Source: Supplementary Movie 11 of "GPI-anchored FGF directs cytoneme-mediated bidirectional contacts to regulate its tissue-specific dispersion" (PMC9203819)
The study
The authors look at how the Drosophila FGF Branchless (Bnl), made by a group of wing imaginal disc cells (the bnl source), reaches the air-sac primordium (ASP), a tracheal epithelium that carries the FGF receptor Breathless (Btl). Both tissues extend thin signalling filopodia called cytonemes. The authors alter how Bnl is held at the membrane and image both tissues.

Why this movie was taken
The source here expresses Bnl:GFPΔC-TM, a GFP-tagged Bnl whose last 40 amino acids are replaced by the transmembrane domain of mammalian CD8a. Live wing discs from third-instar larvae were cultured ex vivo and filmed by confocal time-lapse. Blue: ASP membrane (btl>mCherryCAAX). Red: bnl-source membrane (bnl>CD4:IFP2). Green: Bnl:GFPΔC-TM. Colours are false colours; overlaps give mixed colours. Single merged panel, 10 min between time points, no printed clock. Scale bar 20 µm.

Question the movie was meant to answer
How do ASP and source cytonemes, and any contacts between them, behave over time when the source makes this transmembrane form of Bnl?

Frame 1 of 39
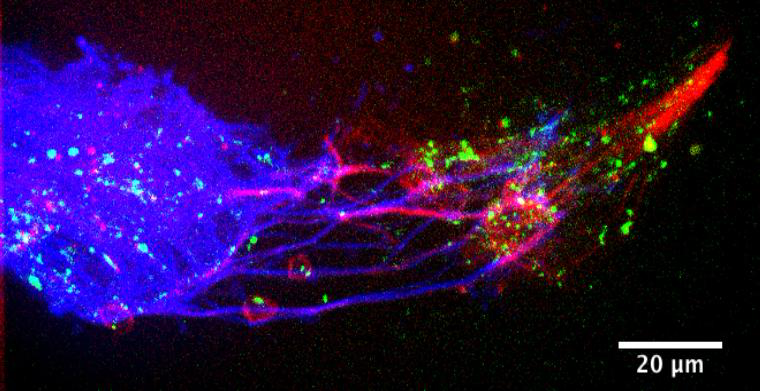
The air-sac primordium (ASP), a tracheal epithelium, is already linked to the Bnl-producing disc cells by a bridge of cytonemes. Normally, ASP cells reach toward the source with Btl-bearing cytonemes, take up Bnl and use the signal to grow and migrate, and source cells also extend cytonemes. In earlier work, Bnl was found to be held on the source surface by a GPI anchor, so handover depends on contact and then release. Here a CD8a transmembrane domain replaces Bnl's C-terminus, which probably makes it harder to release; the test is whether contacts then form, persist or come apart.

Several ASP cytonemes, some branched, cross roughly 50 µm to the source. Source processes run back along them, and the two membrane markers overlap over long stretches, so the cells are probably in extended contact, though a projection could exaggerate this. One source process meets an ASP cytoneme branch at a bright Bnl punctum, a candidate contact site. Bnl is concentrated in puncta around the source, yet many also overlie the ASP, with some source-membrane spots. That suggests ligand has been transferred, perhaps with source membrane. Rounded source-membrane bodies containing Bnl sit along the cytonemes and may be shed fragments. One frame cannot show contact stability.

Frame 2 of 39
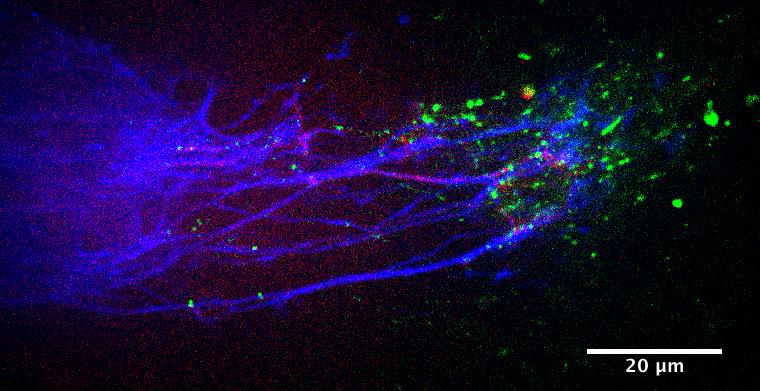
The cytoneme bridge holds together between these two views: ASP cytonemes still span about 50 µm to the source, and the same main branches can be recognised. The source process noted earlier still runs alongside an ASP cytoneme and ends near the same branch point, where source membrane remains, with a Bnl punctum close by. Another source-membrane patch persists on the upper ASP branches. Such partners would often separate if contacts were brief, so this fits stable adhesion, perhaps because transmembrane Bnl stays anchored in the source while bound to Btl. Two time points cannot establish that.

Bnl puncta dot several ASP cytonemes, consistent with ligand held at contacts or carried along them, but direction cannot be read yet. Most puncta over the ASP body, and the rounded source-membrane bodies, are no longer visible. Magnification and apparently imaged depth changed between frames, so this is not evidence of ligand clearance or source-membrane loss.

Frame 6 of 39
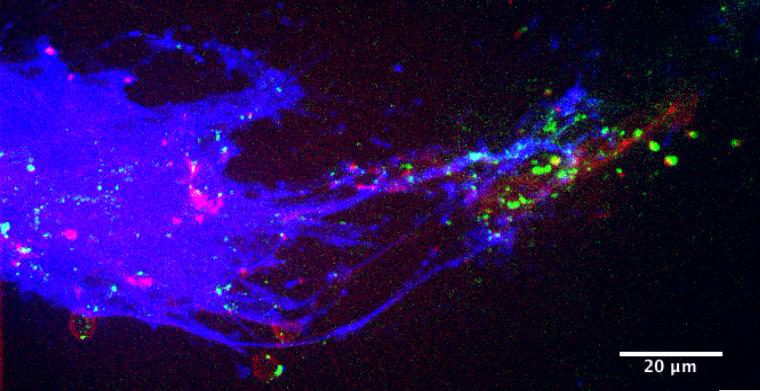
The ASP keeps its hold on the source through fewer links, while the source cytonemes break up. Over about 40 minutes most fine central ASP cytonemes thin out or end as short stubs, while the upper bundle and one long lower cytoneme still span roughly 45 µm. The paired source process stays recognisable for at least the first 10 minutes, then fades; by the end only short pieces and beads of source membrane with Bnl puncta lie along the upper ASP bundle. This looks like source cytonemes breaking while their ligand-bearing pieces stay stuck to the ASP, as anchored ligand bound to Btl could cause, though dimmer source signal and focal drift in the middle time points may hide fine strands.

At the ASP front, source membrane that lay as strands shortens to one compact patch within about 10 minutes and holds its place there, with Bnl nearby. It has probably been pulled across or shed with its ligand. An upper ASP branch also loses its visible connection, yet beaded ASP membrane remains beside source membrane and Bnl.

The many puncta deeper over the ASP, and the rounded source-membrane bodies, reappear with a wider, brighter view, so they need not be new.

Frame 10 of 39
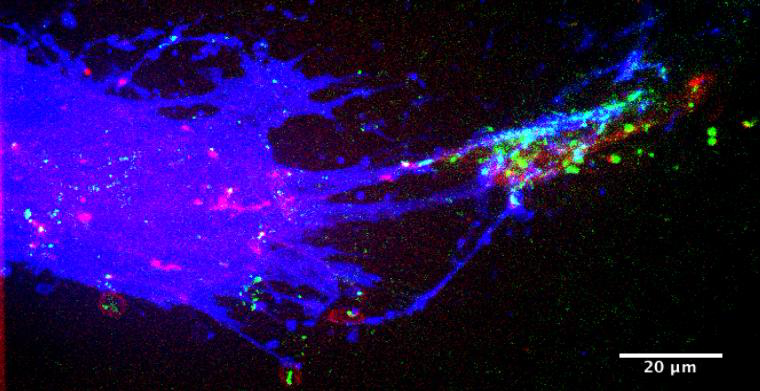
The ASP is strengthening its hold on the source, keeping its old contacts and adding an apparent new one over about 40 minutes. The loose upper strands merge into one compact bundle, and a central protrusion lengthens stepwise until it appears to reach the source, so the earlier loss of central links was not permanent. The lower cytoneme becomes thin and beaded where it nears the ASP, passing a rounded source-membrane body, but it still runs close to the ASP's lower lobe and is not clearly cut. Its far end stays on the source beside the same Bnl puncta, so this contact has now lasted at least 40 minutes.

On the upper bundle, a source-membrane patch with a nearby Bnl spot keeps its place for about 30 minutes, moving only with the general drift toward the source. That favours a locked contact over transport into the ASP. Bnl increasingly overlaps ASP membrane at the source, probably as transmembrane ligand gathers with Btl, though projection could contribute. The sudden upper-lobe protrusions may partly reflect a focus or brightness change.

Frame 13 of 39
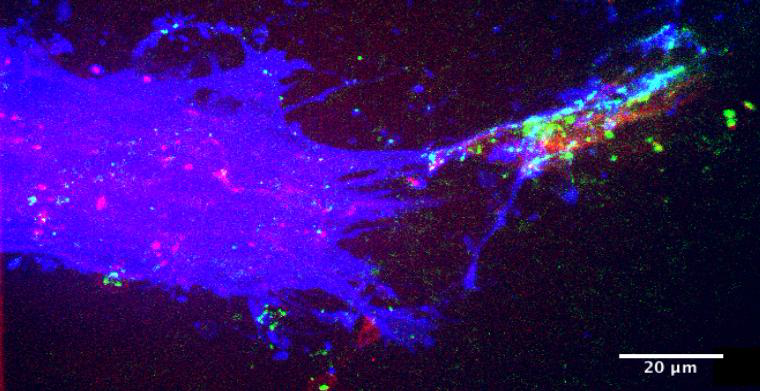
The ASP is losing side links while its upper bundle holds, and the lower cytoneme is being reduced to a thread. Its thick part shortens toward the source, from about 40 µm to about 25 µm, with a first large step in the opening 10 minutes, and ends in a swollen bulb. Fine strands still join bulb and ASP for about 20 minutes; then only faint wisps lie in the few micrometres between bulb and ASP, so a complete break is possible but not shown. The far end stays joined to ASP membrane and Bnl on the source throughout. The weak point is therefore along the shaft, not at the contact, as expected if membrane-anchored ligand and Btl lock the two surfaces while tension thins the cytoneme. Collapse of membrane into the bulb could explain the shortening.

The central protrusion falls short of the source within 10 minutes, so the contact I called new was transient or only apparent overlap.

The ASP front broadens into a cone feeding the upper bundle. The patch of source membrane and Bnl there persists, shifting only a few micrometres toward the source, about as much as nearby structures, with no sign of inward transport.

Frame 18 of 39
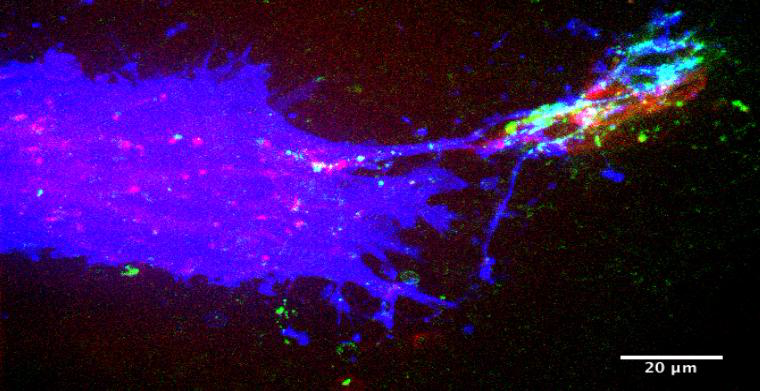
The ASP keeps its main link to the source while Bnl and source membrane move back onto the tissue. The patch at the cone tip now lies about 20 µm deeper over the ASP. Most of the shift comes between the first 10 and 30 minutes, at roughly 1 µm per minute, then it slows, while the bulb-tipped lower cytoneme moves only a few micrometres. This weakens my earlier reading of a locked contact: the ASP has probably drawn in a piece of source process with its ligand, although one step of about 13 µm between views leaves the patch's identity uncertain. A faint trace of source membrane still runs along the tether behind the patch, so the piece may be stretched and not yet torn free.

The broad cone narrows to a slender bundle, whose far end stays spread over the source with Bnl overlapping ASP membrane. That end looks firmly attached, as if most transmembrane Bnl stays bound there.

The lower cytoneme's thick part barely shortens further, remaining near 25 µm. The lower ASP lobe sends a process toward its bulb, and a thin, beaded strand almost closes the gap: a reconnection, or a thread that never fully broke.

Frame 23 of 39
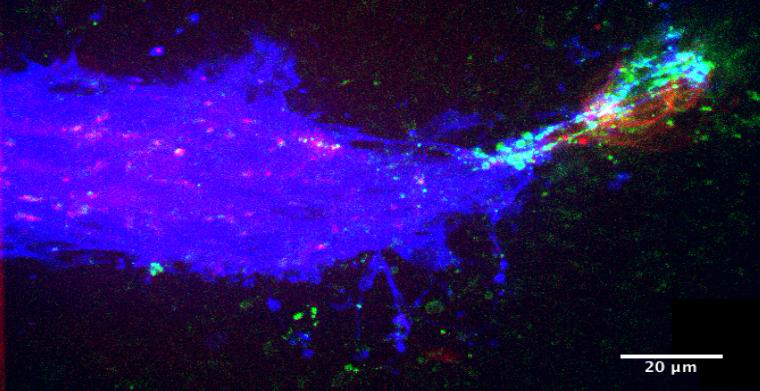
The ASP re-advances on the source, turning a slender tether into a broad attachment. Over 50 minutes its central front spreads roughly 10 µm forward. It meets the lower cytoneme after about 20 minutes, then fills the space beside it until it appears to reach the Bnl-rich contact zone. That old shaft may therefore have served as a foothold, although overlap in projection could mimic fusion or touching. A thin curved thread still reaches the shaft's bulb from the lower ASP lobe for about 30 minutes before it fades, so the shaft was probably never fully cut off.

The old upper bundle thins to a fine strand but holds. At its source end, Bnl gathers with ASP membrane into rounded bodies that lie several micrometres nearer the ASP, mostly in the last 20 minutes. Source membrane also tapers out along this tether toward the ASP, while rounded source-cell outlines sit behind it. Both sides are thus drawn into the link, probably under tension. The bodies may be ligand–receptor clusters in swollen or blebbing cytonemes; they are not clear proof of uptake.

The source-membrane patch over the ASP has stopped moving inward and stays nearly still while the front passes it.

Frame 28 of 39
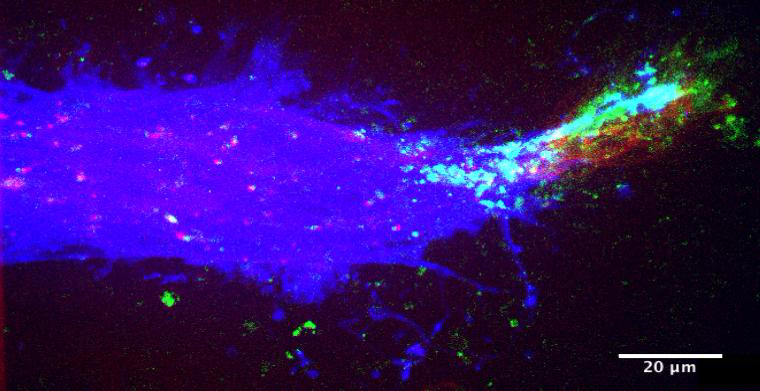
The ASP thickens its attachment to the source while Bnl-rich bodies spread back over its tip. In frame 23 these bodies were confined to the tether. They now reach 10–15 µm further back, mostly in the last 20 minutes. Those furthest back carry ASP membrane but little visible source membrane, so transfer to ASP cells is possible, perhaps as endocytosed Bnl–Btl clusters. Collapsed, Bnl-loaded cytonemes lying over the advancing tip could look the same.

The source is being drawn out toward the ASP as well. Its rounded cells, visible as membrane outlines about 15 µm long, elongate along the axis of the link, and the source edge facing the ASP advances about 7 µm while the far ASP-membrane mass on the source moves only about 3 µm. ASP membrane there packs into a dense band along the same axis. This fits persistent adhesion transmitting tension, though source cells extending by themselves, and a final blurring from focus, could contribute.

The gap beside the fine upper strand closes within about 20 minutes, so the ASP front has probably absorbed it. Side protrusions carry little Bnl; one lower process lengthens but makes no visible source contact. The old source-membrane patch drifts about 5 µm toward the source, half of it shared by nearby debris, so it shows no further inward transport.

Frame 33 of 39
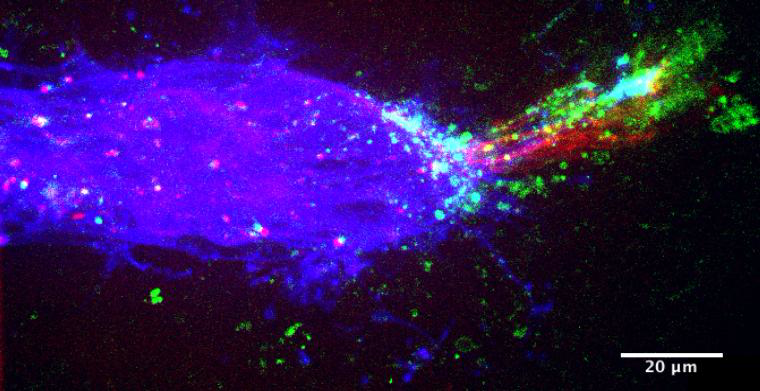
The ASP's thick arm onto the source gives way to fine strands, and the two tissues stay joined. For about 20 minutes a continuous ASP band runs along the source; over the next 10 minutes it thins abruptly along its middle, and the ASP tip draws back roughly 10 µm into a blunt front. Several faint, partly Bnl-coated ASP strands still fan across the gap to the far ASP-membrane mass, and they remain in the last time point. The arm therefore frays but does not clearly break, and its source end stays put with Bnl, probably because anchored ligand stays bound to Btl under tension. A dimmer display of ASP membrane at the same moment exaggerates the thinning.

A source cell follows the retreating front. Paired lines of source membrane, with a darker interior a few micrometres wide, outline an elongated body about 20 µm long carrying Bnl puncta. The source edge facing the ASP moves about 12 µm toward it in 50 minutes, while the far ASP-membrane mass moves under 3 µm. The source is thus stretched, most simply by pull through the adhesion, though active extension by the cell could look similar.

Bnl-rich ASP bodies collect along the blunt front, and rounder puncta dot the tissue just behind it. This fits collapsed cytonemes, with some uptake possible.

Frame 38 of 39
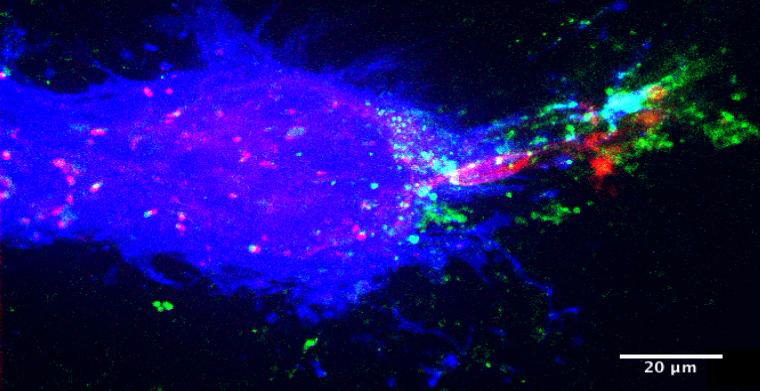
The source and ASP stay coupled, and an elongated piece of the source is being drawn out onto the ASP tip. Over 50 minutes the source outline seen earlier shortens and rounds into a closed spindle, about 15 µm long and 4 µm wide, with bright membrane around a dimmer interior. It is probably a whole source cell and not a bundle of cytonemes, although a sleeve of source membrane over an ASP process could look similar. One pointed end reaches into the Bnl-rich ASP tip, and ASP membrane overlaps it; a thin trailing process joins its other end to the rest of the source. Source membrane left behind bunches into compact patches after about 20 minutes. Pulling through persistent Bnl–Btl adhesion would explain a cell held at the ASP and tethered behind. No break is visible, however, and a source cell migrating toward the ASP could look similar.

The ASP remnant stays on the source, shortening into a rounder, Bnl-rich mass. Fine ASP strands, some with Bnl puncta, cross much of the gap throughout, so this side of the link persists too.

Bnl bodies at the ASP front become sparser without clear inward movement, so uptake remains unproven. The lower cytoneme persists without visible source contact.

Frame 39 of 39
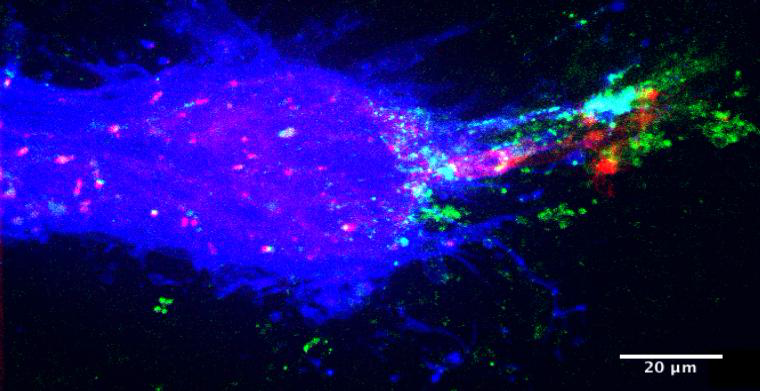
The ASP and source end the movie still joined, and the tear I suspected has not happened. Over these 10 minutes the spindle-shaped source outline, probably a whole cell, stays pinned beside Bnl at the ASP tip, and its thin trailing process still reaches the source. Its source-facing end becomes blunter and rimmed with Bnl, while overlap with ASP membrane extends along more of it. Local tension may have eased, or ASP membrane may be closing around it, though a small focus change could look similar.

Above it, the faint ASP strands brighten into a nearly continuous, Bnl-beaded line from the ASP front to the remnant on the source. This side of the link has therefore survived, or been reinforced.

Across more than six hours, individual shafts thinned or broke and contacts shifted, but the tissues never clearly separated, and both were stretched toward each other. Transmembrane Bnl bound to Btl probably explains this durable adhesion, but proof needs matched imaging of normally anchored Bnl. Bnl at the ASP front shows no clear inward movement, so uptake remains unproven.

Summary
The ASP, a Btl-bearing tracheal epithelium, reaches Bnl-producing source cells through cytonemes. At the start, ASP and source processes cross a gap of about 50 µm, with Bnl puncta along them and at the source. Within 30–50 min the long source processes break into pieces that stay on the ASP, and by 50–90 min fine ASP links thin out or merge into a main bundle. By 120 min a lower ASP cytoneme is reduced near the ASP to a faint thread, but its far end stays on the source. A patch of source membrane and Bnl then moves back about 20 µm over the ASP, and at 170 min one slender bundle carries the main link. The ASP front advances, and by 270 min a broad arm touches the source. At about 300 min that arm frays into fine strands, which persist, and a Bnl-rich ASP remnant stays on the source. From about 200 min the source edge is drawn roughly 30 µm toward the ASP, and by 370–380 min a spindle-shaped source outline, probably a whole cell, sits at the ASP tip with a thin process trailing back to the source. Links are thus remodelled while the overall attachment persists, probably because transmembrane Bnl, held in source membrane, binds Btl across the contact.

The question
The movie answers the question largely for the tissues and partly for single contacts. Cytonemes from both tissues form a lasting, Bnl-rich contact zone: the tissues stay joined for 380 min, while individual shafts thin, break, merge or retract (frames 1, 10, 18, 33 and 39). Failure lies along shafts more than at contacts: source processes fragment (frames 2–6), the lower ASP cytoneme thins (frames 11–18) and the ASP arm frays (frames 30–33), while ends stay on the partner. Both sides deform along the link, the source more clearly (frames 23–38), as expected from mutual pulling, though no force is measured. In the study's short wild-type film (20 min), ASP and source cytonemes are rearranged and several source processes are gone within 10 min; its labels, magnification and 5-min interval differ, so lifetimes cannot be matched. Single contacts here are less certain: the source–ASP pair in frame 1 is followed for only about 20 min, and a central contact around frame 10 was transient or only apparent. Failure of Bnl release is a plausible cause. Overlap in projection, focus and display changes, and 10-min intervals leave true membrane contact and Bnl uptake unresolved.

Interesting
1. Source-marker spots lie over the ASP body throughout (frames 6–39), and roughly half have little visible Bnl:GFP. The ASP may take up source membrane and quench or degrade GFP in acidic compartments; autofluorescence is an alternative. Confidence is low to moderate. Test with discs lacking the source marker, 3D endolysosomal labelling and a pH-stable tag.

2. A source outline with a dimmer interior elongates and ends as a closed spindle about 15 µm long at the ASP tip, trailing a thin process (frames 31–39). Adhesion may be strong enough to pull a whole source cell out of its group; active migration, or a sleeve of source membrane over an ASP process, could look similar. Confidence is moderate for a stretched cell, low for the cause. Test with a nuclear source marker, and by laser-cutting the trailing process and measuring recoil, with and without ASP myosin activity.

3. Rounded source-membrane bodies about 6 µm across, containing Bnl, lie beside the ASP and its cytonemes (frames 1 and 10). Their size suggests whole cells: apoptotic source cells, or haemocytes that ingested source material; large shed fragments are also possible. Confidence in their identity is low. Test with haemocyte and caspase markers and faster imaging.

